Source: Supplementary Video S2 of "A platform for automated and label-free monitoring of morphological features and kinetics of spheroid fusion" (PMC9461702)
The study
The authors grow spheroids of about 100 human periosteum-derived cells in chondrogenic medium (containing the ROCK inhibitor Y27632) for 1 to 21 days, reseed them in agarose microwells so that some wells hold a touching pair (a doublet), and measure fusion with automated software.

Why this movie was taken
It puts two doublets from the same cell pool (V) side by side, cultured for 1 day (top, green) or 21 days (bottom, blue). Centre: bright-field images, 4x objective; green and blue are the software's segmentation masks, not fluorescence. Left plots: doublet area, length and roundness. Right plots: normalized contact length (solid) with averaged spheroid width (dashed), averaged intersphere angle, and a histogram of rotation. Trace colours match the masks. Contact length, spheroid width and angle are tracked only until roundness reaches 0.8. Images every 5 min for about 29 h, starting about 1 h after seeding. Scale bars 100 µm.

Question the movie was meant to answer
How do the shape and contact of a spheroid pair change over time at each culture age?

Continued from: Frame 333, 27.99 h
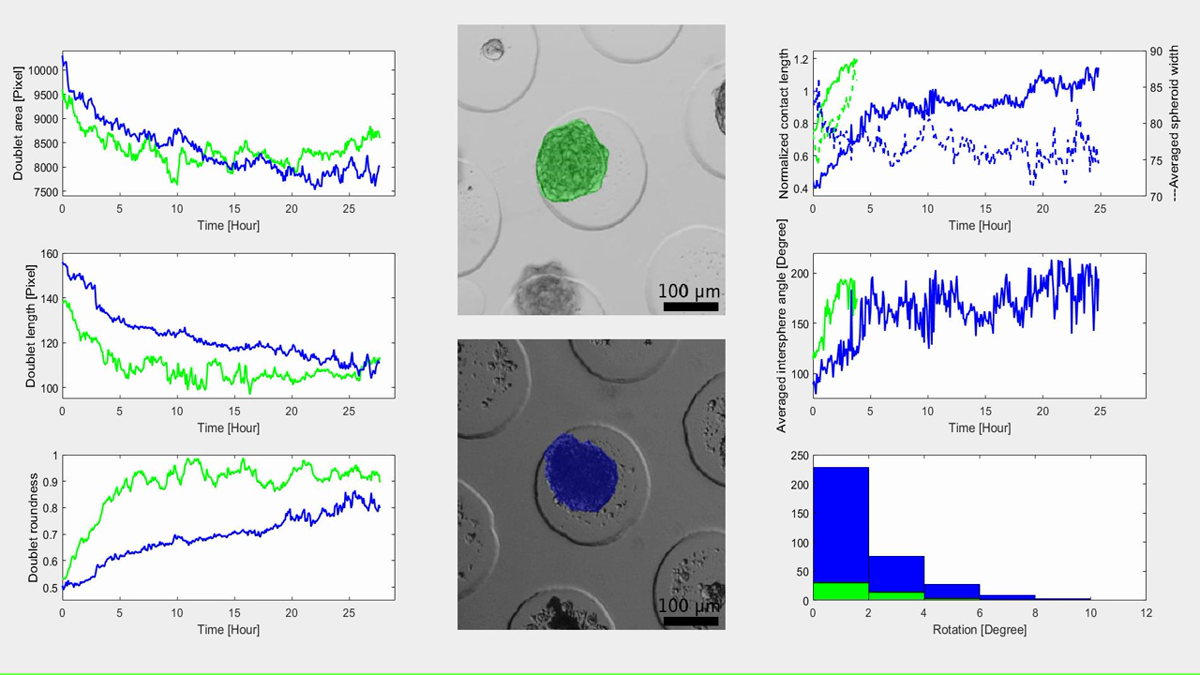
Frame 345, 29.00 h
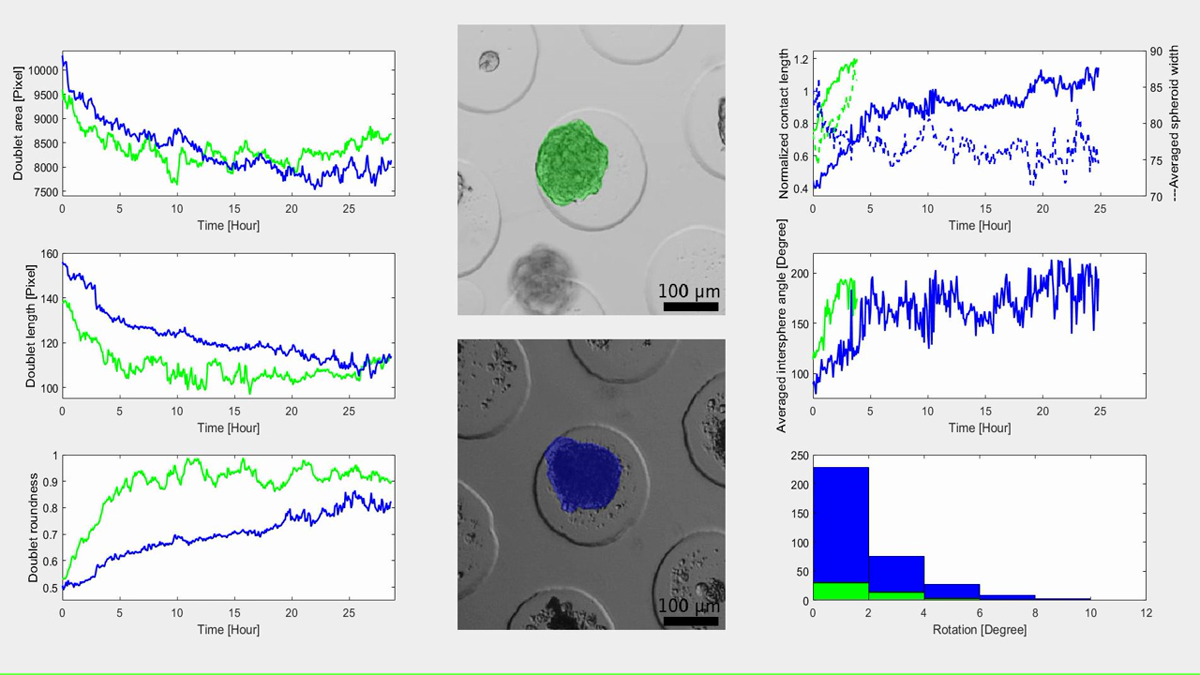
Neither tissue makes clear progress in this last hour; both look like single bodies whose outlines still flicker. The 1-day tissue keeps its angular shape, with roundness near 0.90 and unchanged length and area, so its recent expansion persists. A few pale surface cells or blebs still project at its edge. The 21-day outline fluctuates around 0.8 roundness and keeps its corner toward the well wall, but by the end that corner is mostly a pale, translucent lobe. The dense tissue beside it looks rounder than the whole outline, so the final figure probably understates its rounding. A neighbour of the 1-day tissue slides further across its well rim while blurred, supporting my reading that it has lifted.

Over the whole movie, both pairs fuse, but the 1-day pair passes 0.8 roundness roughly seven times sooner. The 21-day pair closes most of its neck well before it rounds, which fits adhesion acting at the junction while older, probably matrix-rich tissue resists bulk rearrangement. Stiffness was not measured, the older partners were unequal in size, and with one doublet per age, variation between pairs could contribute.

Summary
Two touching spheroids fuse when cell adhesion widens their junction and tissue surface tension draws them toward one sphere, against resistance to cell rearrangement. The 1-day pair starts lumpy, with a broad contact. It fills its cleft by about 1.5–2.7 h, passes 0.8 roundness at about 3.6 h and reaches about 0.93 by 6.6 h. It then stays fused, but its surface bulges and its shape fluctuates between about 0.87 and 0.98.

The 21-day partners are unequal (roughly 90 and 105–110 µm) and start with a narrow neck. Contact rises from 0.4 to 0.9 by about 5 h, then nearly stalls while roundness creeps to 0.71 by 17.7 h. After 19 h the waist widens again, but loose cells or debris in the last cleft also count within the outline. Roundness touches 0.8 from about 20 h, passes it at about 24.9 h and ends near there, with a pale lobe forming a corner beside the well wall.

I earlier read much of the area loss as compaction. Two spheres of similar size merging at constant volume would lose about 20% of projected area, so fusion geometry could explain most of it.

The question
The movie answers clearly for these two doublets, but only partly for culture age. Both pairs shorten, widen their contact and become rounder; the 1-day pair passes 0.8 roundness roughly seven times sooner. It is cleftless by 2.7 h, whereas the 21-day pair still shows a cleft at 8.77 and 17.70 h and looks like one body by 25–29 h. The frames at 1.10, 8.77 and 29.00 h, with their traces, show this best. A 7-day pair from the same cell pool in the study's companion movie is tracked until about 16 h, which fits a graded effect of age. Mesenchymal stem cell spheroids behave alike: 1-day pairs round faster than 7- or 14-day pairs (PMC13579038). One doublet per age still cannot separate age from pair-to-pair variation, and starting contact and partner size differed. Stiffness was not measured. The 21-day contact and angle are affected by a refocus near 4.2 h and by loose material in the clefts.

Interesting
First, the 21-day pair closes most of its neck by about 5 h but rounds over the following 20 h, with one flank lagging. Matrix may hold tissue near an elastic limit until remodelled. A second closing step after 19 h is less certain, because the body turns and loose material fills the notch then. Matrix-degrading enzymes, protease inhibitors and matrix staining across many doublets, with outlines drawn on the dense tissue alone, would test it.

Second, the fused 1-day tissue repeatedly elongates and recovers, sends out pale lobes and thin strands, and once slides about 60 µm across its well in half an hour with little turning. Neighbouring spheroids also bulge, so this is not special to fusion. Surface cells may be motile or blebbing under weak tension, perhaps because of the ROCK inhibitor. I am fairly sure of the lobes and the slide, less of the mechanism. Washing out the inhibitor while imaging membrane and myosin in 3D would help.

Third, the 1-day projected area rises by about 8% between roughly 20 and 29 h without clear unfusing. Flattening, loosening or growth could each explain this. Confidence is low to moderate; light-sheet volume measurements with proliferation labelling could separate them.

